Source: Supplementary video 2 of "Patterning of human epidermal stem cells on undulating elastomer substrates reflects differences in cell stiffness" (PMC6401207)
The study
The authors grow primary human epidermal keratinocytes (strain km) on collagen-coated PDMS elastomer moulded to mimic the undulating junction between epidermis and dermis, and study how the position of cells on the raised tips, slopes and base relates to their behaviour and physical properties.

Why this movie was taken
It is the lower-power time-lapse of unlabelled cells, filmed to follow cell movement on the patterned substrate. It is a single greyscale transmitted-light view with no fluorescent marker; no drug treatment is mentioned. Cells were seeded 24 h before imaging, on a JuLI Stage recorder, with one image every 1–2 h; the exact interval and total duration are not given. No clock or scale bar is visible. The repeated round shapes belong to the moulded pattern. The paper's main pattern has circles 150 µm across, 300 µm centre to centre, but it does not say which pattern is shown here, or label tips and base in this view.

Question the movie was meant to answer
Do the cells move on the undulating substrate, and if so where and in what manner?

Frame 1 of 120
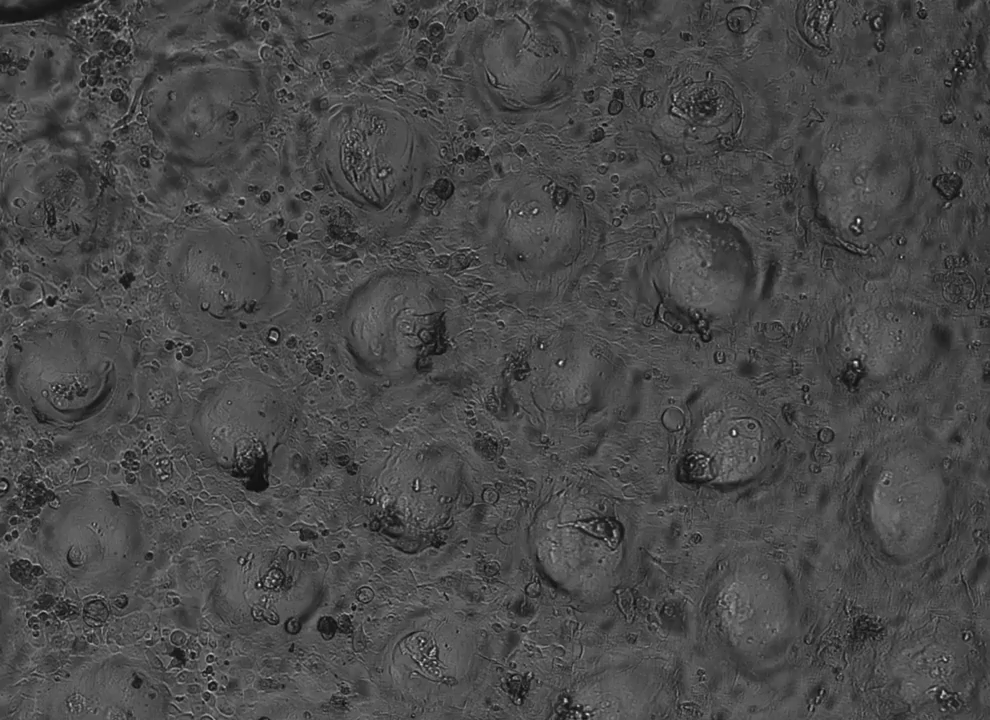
Primary human keratinocytes have built a largely continuous epithelial sheet over collagen-coated PDMS moulded like the epidermal-dermal junction, and multicellular clusters lie stretched over many of the round features. In epidermis, basal keratinocytes grip collagen-rich matrix through β1 integrins, hold one another through E-cadherin junctions and desmosomes, and either divide or detach, stratify and differentiate. On static undulating PDMS, β1-integrin-bright stem cells cluster on the tips (PMC6388717), and curvature may contribute by changing adhesion, junctional tension and actomyosin contractility. The movie asks whether cells in such a sheet still move, and whether tips, slopes and base differ.

About a day after seeding, cells between the features already touch along shared borders, forming a cobblestone of small polygons, clearest in the left half; elsewhere borders are faint, so confluence there is less certain. On the features, groups of rounded, refractile cells are drawn out between taut, pointed edges, as if junction-linked cells were pulling against a few anchors; they probably lie on flatter cells, though few outlines resolve there. Single round cells and dark debris-like clumps on the sheet are probably unattached, dying or shed, though some could be mitotic. Without labels, differentiation state is not readable, and one frame cannot show movement.

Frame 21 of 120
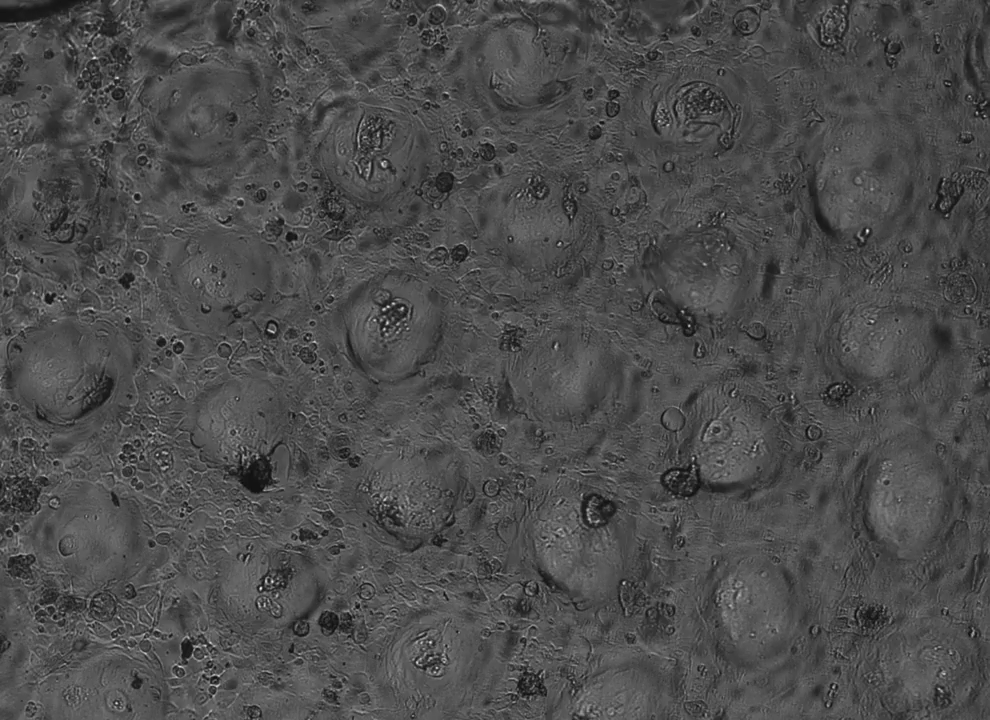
Cell clusters on the round features are contracting and shifting, while the sheet between them stays continuous but redraws many of its cell borders. On the feature left of centre, a ragged cluster leaves the edge, moves inward and becomes a compact group of rounded cells over the middle. On a lower central feature, a stretched, pointed flap has already rounded into a ball by the first change, then shifts out to the upper rim. On the feature above the left-of-centre one, a long cluster gives up its hold at the far rim and shortens. Other clusters move outward or along a rim, so no common direction toward tip or base is evident. Nearby single round bodies barely move, which argues against stage drift.

Cohesive rounding suggests that cadherin-linked cells are pulling together through actomyosin while their hold on collagen is weak; passive detachment and settling of dying or shed cells remains possible. Only three separate images are shown here, two steps or about 2–4 h, and clusters travel roughly a fifth of a feature's width per step.

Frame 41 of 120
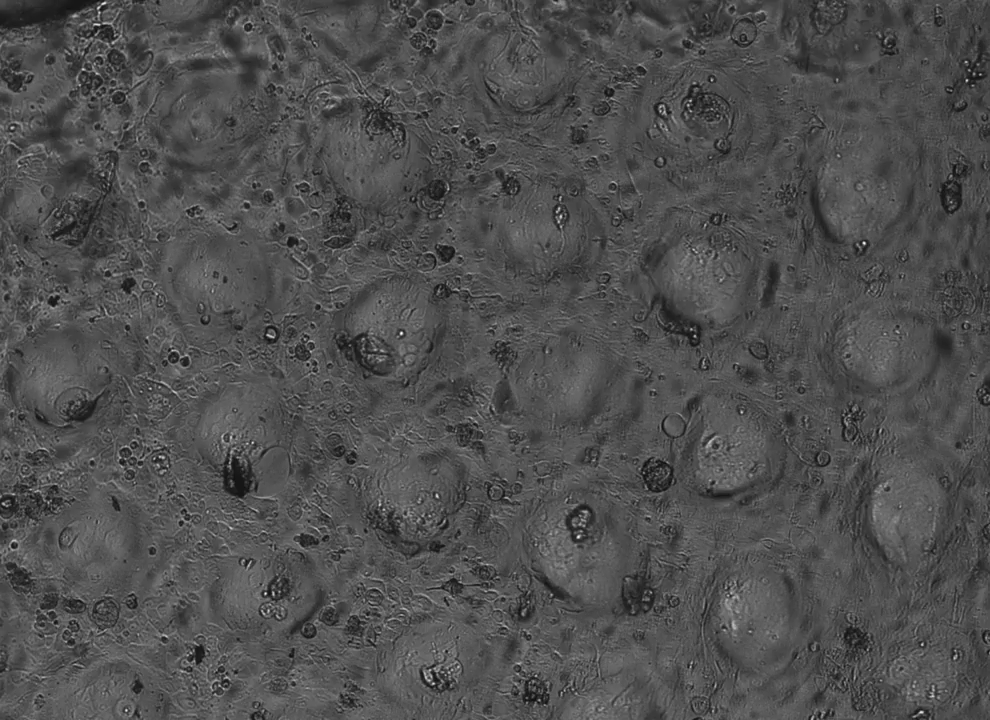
The aggregates on the round features are still compacting and changing place, some outward to feature rims and one inward, while the sheet between them remains continuous and its small cells keep changing outline. The group that had gathered over the feature left of centre spreads toward one side, then packs into a dense clump at the rim, so its earlier inward move was not lasting accumulation at the centre. On the feature above it, another cluster draws up to the far edge and becomes a tight, spiky knot. The lower central ball does the reverse, leaving the upper rim for the interior. These differing directions argue against one uniform flow.

Beside a feature right of centre, a clump loses its visible tether, then rounds into a separate ball. That order fits junction-linked cells whose cortical tension rounds them once adhesion to their neighbours or substrate fails, though passive release of dying or differentiated cells could look similar.

Small outlines on the vacated left-of-centre feature suggest that flat cells remain beneath, so aggregates may be sliding over a cell layer rather than crawling on collagen. Beside the dark clump at the lower-left feature's rim, a smooth, sharply edged clear area enlarges; it could be a fluid-filled blister, a giant bleb or a gap bounded by taut cells.

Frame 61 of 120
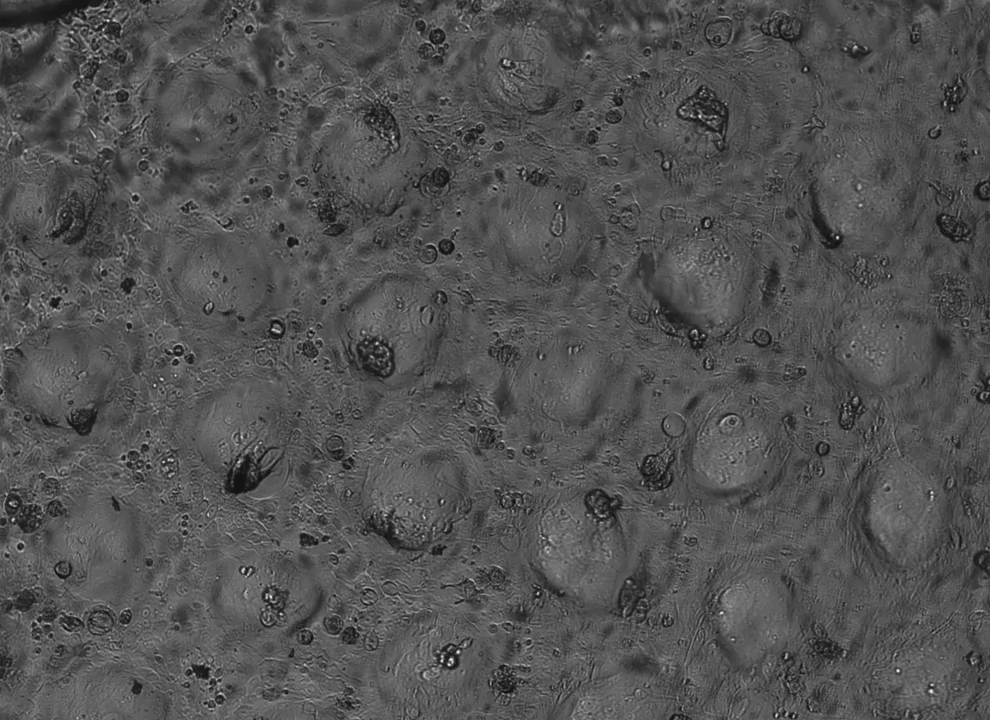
The aggregates keep remodelling as cohesive groups, and several are now held at feature rims. The left-of-centre clump first draws into a dense, elongated mass along its rim, then rounds into a mulberry-like ball without leaving. On the lower central feature, a group of rounded cells moves from the interior to the upper rim in two steps, while the top-right cluster opens out and then recompacts near its feature's middle. Rimward movement is therefore frequent but not universal.

The ball right of centre, which I read as released, now has a strand running toward the neighbouring feature, while a ring-like body beside it stays put. It probably remained attached or regained a hold, so its separation was not final. Such stretching and rounding suggests contractile cells pulling against a few anchors, though passive tugging by moving neighbours is possible.

Single cells move too: on the right-of-centre feature, a cell with a crescent-shaped edge and a dark central spot travels from one side toward the upper part, about a tenth of the feature's width per image, across outlines that look like other cells. Between features the borders are as crisp as before but lie in new places, so sheet cells are probably changing shape and neighbours.

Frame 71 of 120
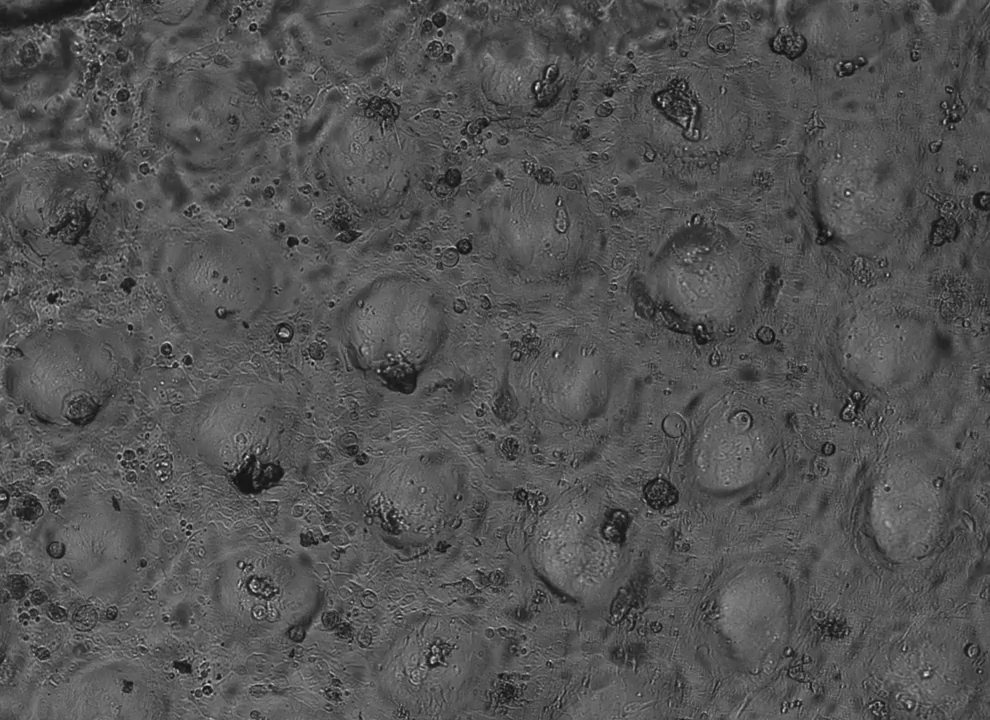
Aggregates keep pulling together and sliding to feature rims within this single step between images. The left-of-centre mulberry-like ball moves along its rim and flattens into a dark wedge overhanging the edge, leaving the feature's surface mostly clear. The lower central cluster slips along its upper rim, the cluster on the top central feature moves from the interior to the edge, and the spiky knot left of it sits farther out. The top-right cluster stretches instead, staying inside its feature. Rims probably hold aggregates through firmer adhesion or by trapping them at a change of slope; the view cannot separate these.

The tethered ball right of centre becomes rounder and sits farther from the unmoved ring-like body, with only faint strands between them. That fits cortical tension rounding a weakly anchored group, though passive displacement is possible.

Beside the dark rim clump of the lower-left feature, the smooth clear area has gone, and the clump now bulges a rounded, granular lobe into that place. A blister or bleb may have collapsed, or cells from the clump may have closed a gap. Between features, cell outlines are again redrawn, with no gain in alignment around the rims, so nothing here shows sheet cells lining up under tension.

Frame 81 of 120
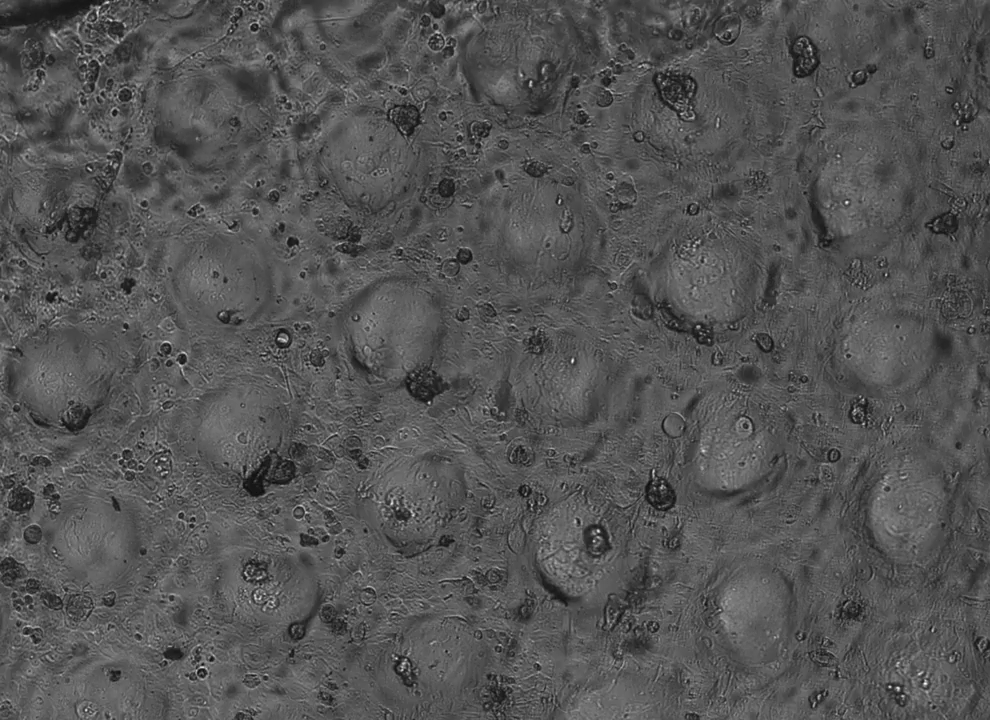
Aggregates keep changing shape and anchorage, and one has now moved off its feature while the sheet around it stays continuous. The wedge left of centre rounds into a compact, granular ball just outside the rim, so that edge held it only temporarily. The spiky knot above it also tightens and shifts along its rim. Both changes fit actomyosin tension pulling junction-linked cells together as some attachments give way, although passive rolling or traction from sheet cells beneath could move a ball similarly.

Outward movement is still not a rule. The bottom central cluster moves to its feature's edge, but the lower central one returns inward, which weakens my suggestion that rims reliably trap or hold aggregates. Farther left, the dark rim clump and its new granular lobe draw apart into a narrow wedge and a rounder group, so cohesion can loosen too.

Small outlines on the lower central feature suggest a cell layer beneath its moving cluster. The ball right of centre barely moves and keeps a short projection, consistent with residual attachment.

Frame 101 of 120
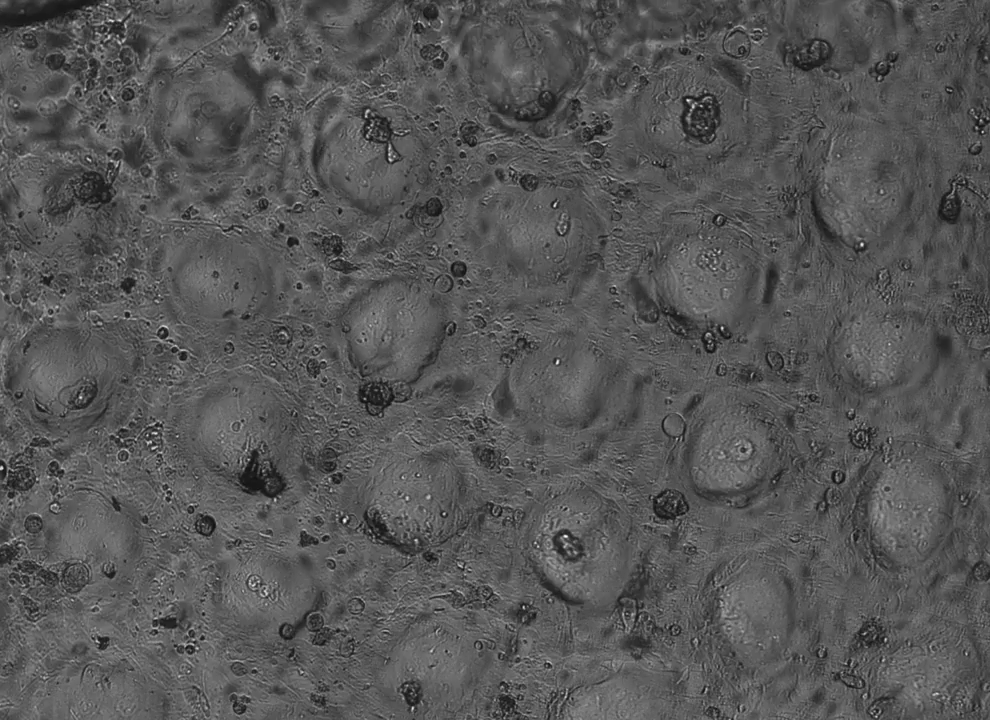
The aggregates are still being remodelled by changing attachments, moving inward, outward and, in one case, right off a feature. On a feature toward the lower left, a dark cluster leaves a pale group of cells behind and appears as a ball beyond the rim by the first change, about half a feature's width away, where it then stays. It probably let go of its neighbours and rolled or was carried. The top-right cluster compacts at the middle of its feature, the lower central one crosses its feature's interior, and the far-left rim clump returns onto its feature, while the top central cluster moves to its rim, so position alone does not set direction.

The spiky knot shifts onto its feature and extends a tapering process, first short, then longer. This could be a leading cell gaining traction or a cell stretched between knot and surface. Left of centre, the granular ball moves along its rim and gains smooth, rounded lobes, perhaps loosening cells or blebs. The ball right of centre loses its projection early and barely moves afterward, so that projection was not its only anchor.

A round cell between left-hand features loses the bright central band it had carried unchanged since the first image. Many hours with the band, and no daughters, argue against a metaphase plate; a dying or refractile cell fits better.

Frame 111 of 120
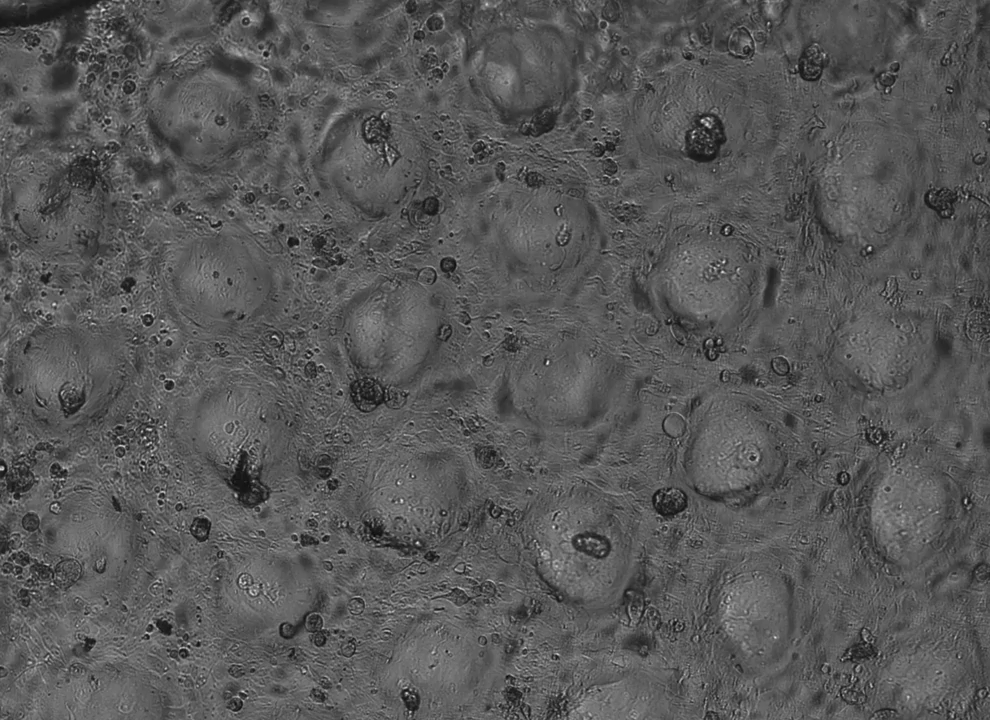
The aggregates keep tightening as cohesive groups and turning over their anchors, while the sheet stays continuous and its outlines keep changing. The top-right cluster rounds up and slips off its feature's middle, and the lower central cluster becomes a smooth-edged oval that shifts across its feature rather than settling there. The top central cluster slides outside its rim, so central positions look no more stable than rims.

The spiky knot stays where it was and keeps its tapering process, which is slightly longer and ends in a broader, diamond-shaped foot, while a side process is lost. The foot therefore has a lasting hold, which fits an anchored, spreading cell, but it has not yet pulled the knot along. The granular ball keeps its smooth lower lobe as a rounder outline, and the clear round body beside it sits a little farther off, joined by a beaded contact; this looks more like a cell loosening from the group than a bleb being drawn back in. At the far right, a tethered clump has its tail pointing a new way, consistent with a flexible anchor around which it pivots.

Long strands between some left-hand features have disappeared, although fine detail there is no weaker than before. Sheet cells may have released tension or slid past one another.

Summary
Keratinocytes in a sheet balance grip on matrix, through integrins, against cadherin and desmosome junctions and actomyosin tension; weakly gripping groups should round up. Here the sheet between the features stayed continuous but kept redrawing its cell borders, while multicellular aggregates on the features repeatedly moved and changed shape. At frame 1 they were ragged or stretched. By frame 41 the left-of-centre cluster had crossed its feature to another part of the rim, and the lower central flap had become a rounded group. By frame 71 several sat at rims, including the left-of-centre wedge. By frame 81 that wedge was a ball just outside its feature, and the lower central group was moving back inward. By frame 101 another cluster had left its feature toward the lower left, and the spiky knot had returned onto its own. By frame 111 the left-of-centre, lower central and top-right groups were compact. Contractile pulling with changing anchors probably explains this, though passive displacement could contribute. The file holds twelve separate images, each shown ten times, so about 11–22 h passes.

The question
Yes for aggregates and at least one single cell, only partly for the sheet. Aggregates shift across features, along rims and sometimes off them, mostly as cohesive, reshaping groups; the left-of-centre and lower central groups move about a fifth of a feature's width per image. The lower central group covers about two feature widths yet ends close to where it began, so it wanders. Movement goes inward and outward, and neither rim nor middle is a consistent destination. A single cell on the right-of-centre feature also roams over its surface, about a tenth of its width per image. A ring-like body beside it keeps its place apart from one small whole-field shift at frame 31, so drift does not explain the rest. Sheet outlines change in every image, so cells there probably change shape and place, but sampling is too sparse to follow them individually. The movie cannot assign movement to tips, slopes or base, because height is not readable, or separate active crawling from being carried by cells beneath.

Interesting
First, aggregates probably move over other cells. Small outlines appear on features they vacate or cross (frames 41 and 81). This could mean differentiating, loosely attached cells slide on a basal layer; in other work such cells can move relative to the basal cells beneath them (PMC6388717). Confidence is moderate. Confocal imaging with involucrin and β1-integrin staining, plus viability dye, would test it; blebbistatin or E-cadherin blockade would show whether compaction needs tension and junctions.

Second, a dark clump stays at the same rim of the lower-left feature in frames 1 to 111, although it opens and closes. Some rim sites may hold cells firmly, or trap dying ones. Its persistence is clear, its cause is not. Mapping focal adhesions and collagen, and comparing flat substrates, would help.

Third, a smooth, sharply edged clear area beside that clump is small at frame 1, largest around frames 41 to 51, and gone at frame 71, when a granular lobe of the clump fills its place. It could be a fluid-filled blister, a giant bleb or a gap in the sheet held open by taut cells. Confidence is low; faster imaging with membrane and death dyes would distinguish these.

